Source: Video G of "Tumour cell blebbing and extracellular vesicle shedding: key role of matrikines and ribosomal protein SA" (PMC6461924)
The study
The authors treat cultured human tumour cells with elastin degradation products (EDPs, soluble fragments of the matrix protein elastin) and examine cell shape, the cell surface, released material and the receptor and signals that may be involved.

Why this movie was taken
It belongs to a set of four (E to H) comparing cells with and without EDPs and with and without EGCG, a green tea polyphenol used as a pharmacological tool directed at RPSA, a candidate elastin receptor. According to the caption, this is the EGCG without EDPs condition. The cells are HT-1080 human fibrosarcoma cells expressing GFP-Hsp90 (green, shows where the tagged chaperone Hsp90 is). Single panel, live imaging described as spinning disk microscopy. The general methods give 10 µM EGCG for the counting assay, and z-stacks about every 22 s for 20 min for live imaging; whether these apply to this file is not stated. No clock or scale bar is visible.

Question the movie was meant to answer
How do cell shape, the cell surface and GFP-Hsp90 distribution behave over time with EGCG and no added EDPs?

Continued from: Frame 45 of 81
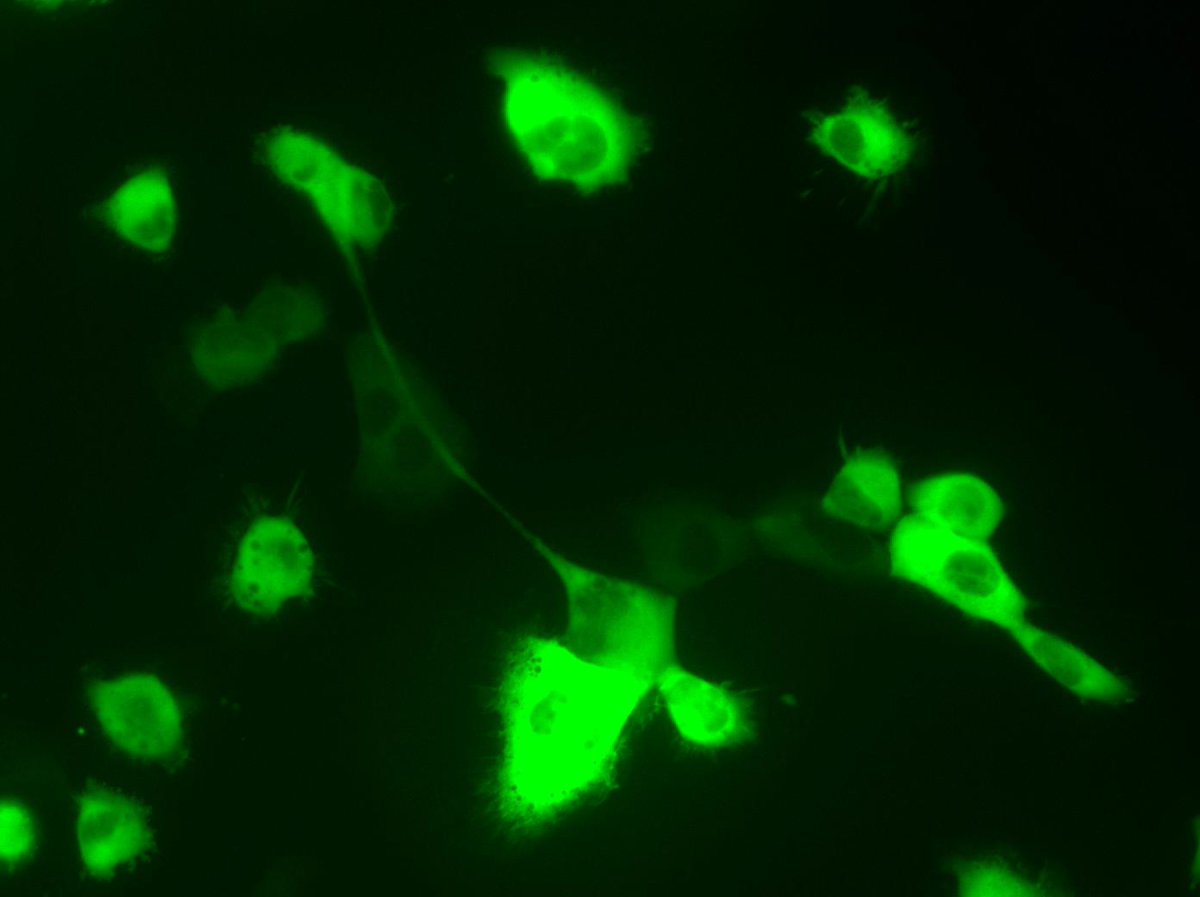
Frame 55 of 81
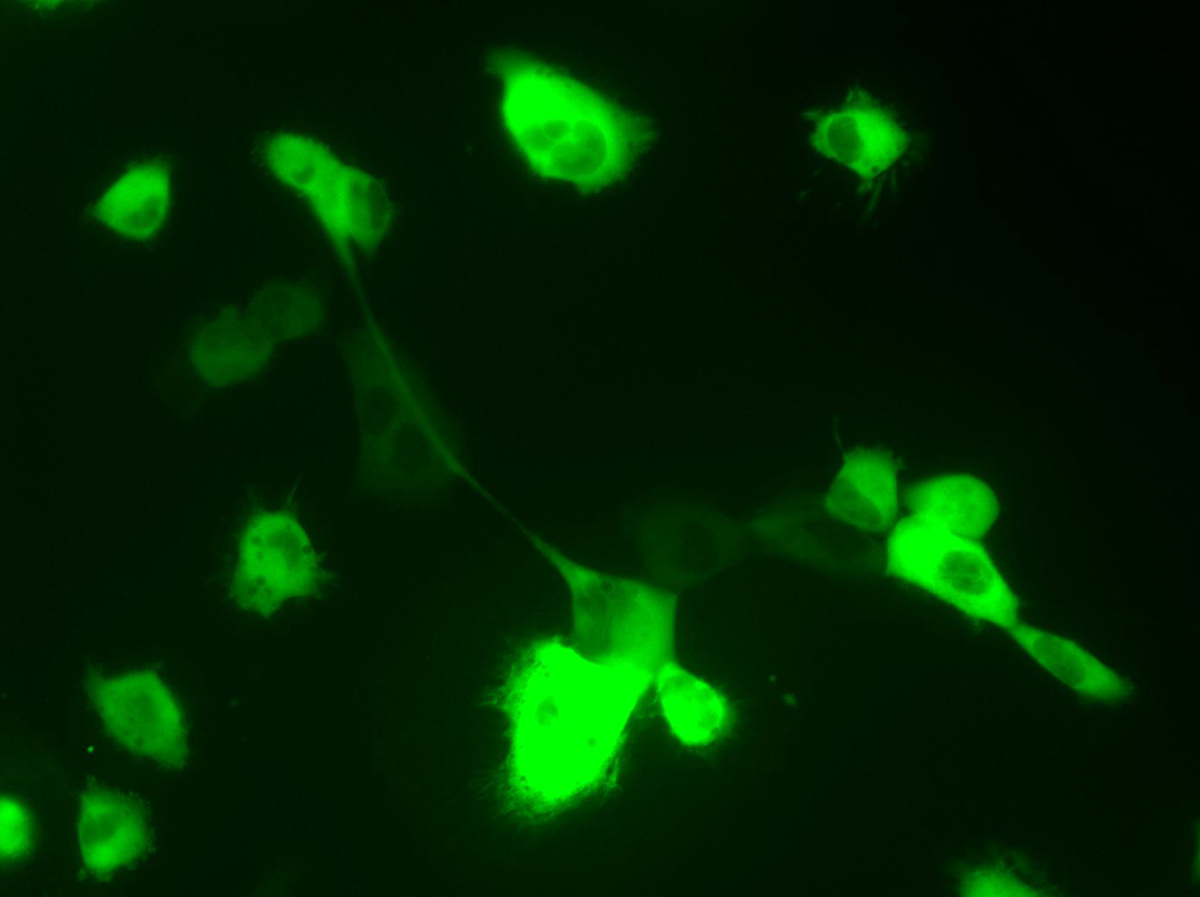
Contraction is now concentrated in a few cells, and a small particle moves past one of them. The small neighbour of the brightest cell draws in its fringed outer edge and rounds up. At frame 48 a tiny GFP-Hsp90-positive particle appears beside that edge and then drifts away as the margin withdraws. It looks like a release, but a similar particle had approached this cell from its other side and faded at its margin about five frames earlier, moving the same way. One particle passing the cell is therefore the simpler reading, though a fresh fragment cannot be excluded. The blob a little farther out is different: it has stayed fixed since the cell's strand let go near frame 20, as expected for membrane and cytoplasm left on a retraction fibre.

The particle that separated from the collapsed cell stops wandering at about frame 52 and stays put beside the vacuolated cell, so it has probably stuck to the substrate. The brightest cell's outer margin retreats a little further into fine strands, while the far upper left cell tightens its lower side.

Two rounded left-hand cells become more angular, with small corners and ruffled extensions, and the upper binucleate cell's right edge reaches slightly farther. Actin-driven protrusion therefore probably persists, so rounding does not look like simple loss of viability. The long tether holds, and Hsp90 in the cells stays mainly cytoplasmic.

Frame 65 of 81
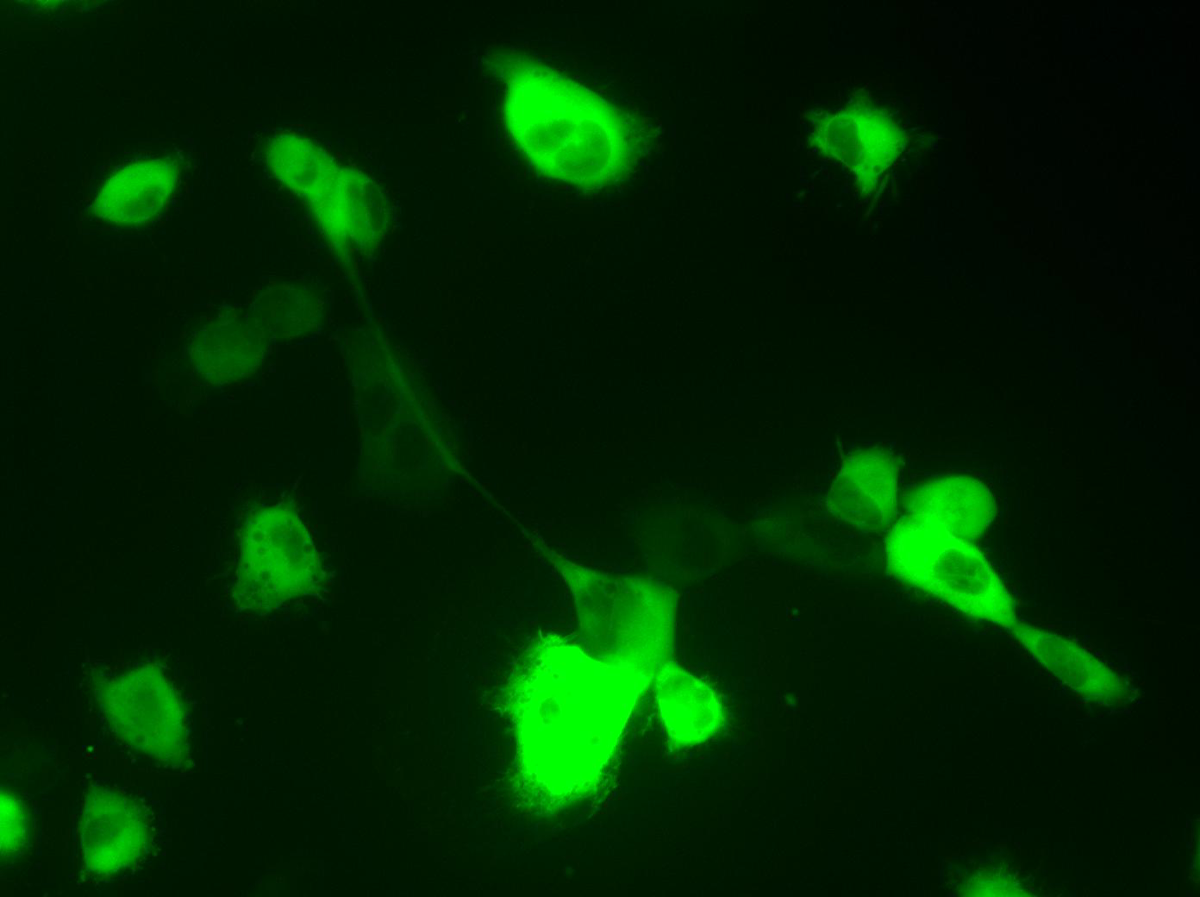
The cells have moved from wholesale rounding to reshaping around remaining anchors. The far upper left cell flattens from a compact body into a lens with a point at each end, mostly by frame 60. Its far upper tip gains a small fringe while its underside draws in, so it is probably regaining an axis through local protrusion as well as contraction. The isolated upper right cell sends a tapered pole out beside its old fibres by frames 58 to 60, so a contracted cell can extend again, probably along adhesions it had kept. The small neighbour of the brightest cell narrows and becomes angular, with a pointed lower corner. The vacuolated cell and the two lower left cells keep angular, spiked outlines, which again argues against simple loss of viability.

The tiny particle that passed that neighbour drifts on, while the blob left on the substrate stays put. It therefore looks free in the medium, carried by flow and diffusion. It could be a vesicle containing Hsp90 or floating debris, and since it seems to have arrived from elsewhere, its source is unknown. The long tether holds, and Hsp90 remains mainly cytoplasmic without widespread blebbing.

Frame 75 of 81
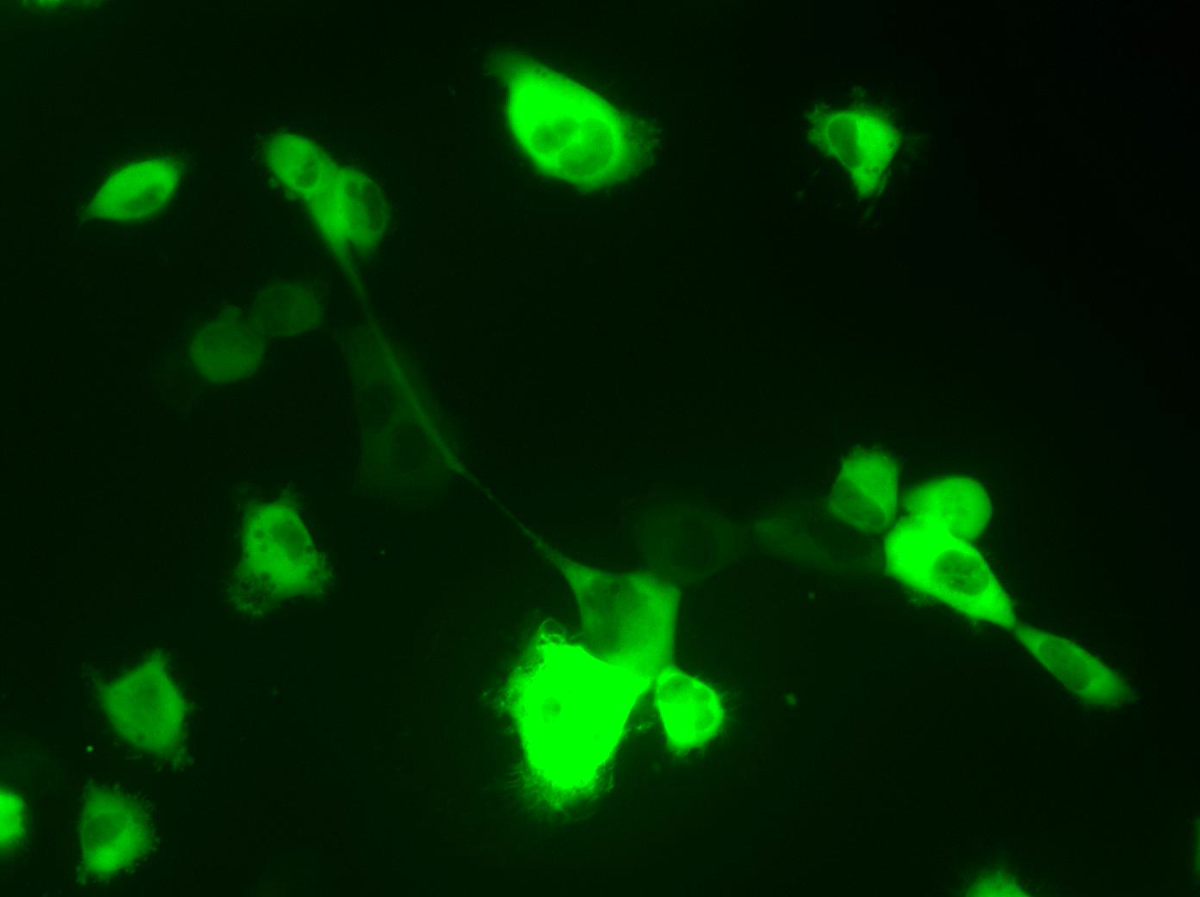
The cells are now remodelling their edges more than their bodies, which suggests that most of the contraction is over while surface dynamics continue. The brightest cell draws in only slightly, but its margin turns into finer, hair-like strands, and a small curled loop stands up at its upper edge by frame 75. The loop could be a folding ruffle or a slack retraction fibre curling after its tip let go. The formerly triangular cell's lower margin thins into a dim, lacy rim with small ring-like folds, probably ruffles or small blebs, as its brighter cytoplasm gathers centrally.

The isolated upper right cell narrows at its sides, yet its lower pole fills with bright cytoplasm beside the fading strands, so it is changing shape along an axis and not simply shrinking. The upper left cell of the right-hand cluster swaps its spike for a short fringe, and the far upper left cell sharpens at both ends.

The free particle drifts until about frame 71, then hovers in one area; other tiny spots move through cell-free areas, again without a visible source. The long tether holds, and Hsp90 remains mainly cytoplasmic.

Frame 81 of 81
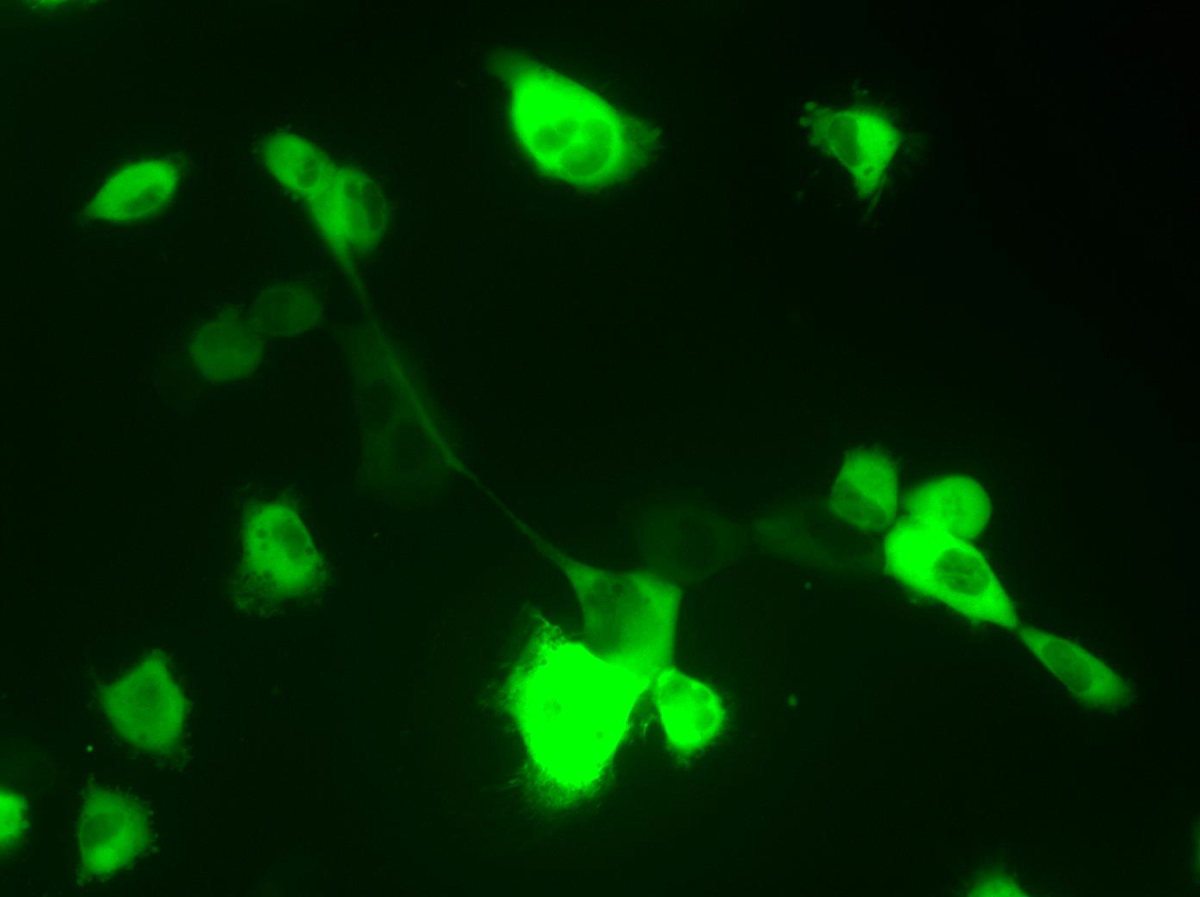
The cells end in a quieter state, with bodies nearly still while their edges keep folding and unfolding. The curled loop on the brightest cell shrinks into a crumpled tuft by about frame 78 and leaves short spikes by frame 81, so a collapsing ruffle now seems likelier than a snapped retraction fibre. The isolated upper right cell grows a few rounded, bead-like tips on one side, either small blebs or swollen fibre ends. The vacuolated cell pushes a small rounded lobe from its upper corner, clearest at frames 79 to 80, and has mostly withdrawn it by frame 81, so its surface is still making brief blebs or ruffles.

The long tether survives to the end. The small particle in the cell-free area still wobbles without clear net travel, so it may be loosely tethered or the flow around it may have slackened.

Overall, in EGCG without elastin fragments, many cells contracted and some lost contacts, yet ruffling continued, blebbing stayed local and Hsp90 in the cells remained mainly cytoplasmic. One collapsing cell probably shed a single positive particle early on. Whether EGCG caused the contraction needs the companion movies.

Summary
HT-1080 cells keep their shape by balancing actin-driven protrusion and adhesion against actomyosin contraction. In this movie the balance shifts toward contraction. Cells start spread and ruffling (frames 1–2), then one collapses abruptly (5–6), forms probable, mostly reversible blebs, and appears to shed a GFP-Hsp90-positive particle (10–12). Links fail next: the right-hand tether is lost at 13–15, the upper cell–cell contact snaps at 24–25, and the thread to the brightest cell goes at about 26. By 35 most isolated cells are compact, some with straight, probable retraction fibres. Later contraction is slower and more local (35–55). Several cells become angular, regain an axis or extend a new pole (55–65), and edges keep folding to the end. Cells brighten in GFP-Hsp90 as they compact, most simply because they thicken.

There is no clock. At 22 s per frame, 81 frames would last about 29 min, not 20, so I give frames only.

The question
The movie answers this partly. With EGCG and no added fragments, as labelled, many cells contract and lose contacts (compare frames 1, 21 and 35), while ruffles and spikes persist (55, 81). Blebbing stays local. GFP-Hsp90 remains mainly cytoplasmic. Nuclei are almost hidden in the brightest cell by 81, but bright, saturated cytoplasm over them explains this better than nuclear entry. One particle probably comes off a collapsed cell; another drifts in from open medium, and a third bright blob is a fixed remnant of a strand. Regulated secretion is neither shown nor excluded, and surface Hsp90 cannot be resolved.

The companion movies argue against blaming EGCG alone. Between frames 3 and 81 the bright cell-covered area falls by roughly 45% here, 25% without EGCG or fragments, 55% with fragments and 15–20% with both. These are single fields with unequal brightness and focus, so the ranking is weak, but contraction plainly also occurs untreated. Light or handling may contribute. Other work links EGCG to both activation and suppression of myosin phosphatase, depending on the cell type (PMC9140100), so it does not predict the direction here. RPSA's role cannot be judged from this movie.

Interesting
1. A round bud on the collapsed cell's lobe (10) is separate at 11, wanders as a bright particle, and stays fixed beside the vacuolated cell from about 52. Blebbing could shed Hsp90-containing fragments without added elastin fragments. Separation is fairly clear, though a passing particle could mimic it. Test with a membrane marker, faster z-stacks and counts of shed particles in all four conditions.

2. The long tether survives recoil of the paired cells, while others break, although the dim cell beneath it contracts to about half its area. It could be a sturdy, microtubule-containing division bridge, or be supported by that cell. Survival is clear; its nature is a guess. Test with tubulin, actin and midbody markers, and photobleaching for cytoplasmic continuity.

3. The lowest cell of the right-hand cluster lengthens into a spindle (frames 1–35) and stays joined by a narrowing neck. The neighbour's contraction may be stretching it, although it could be polarising itself. Lengthening is clear, cause uncertain. Test by laser-cutting the neck, with traction-force imaging and a myosin inhibitor.

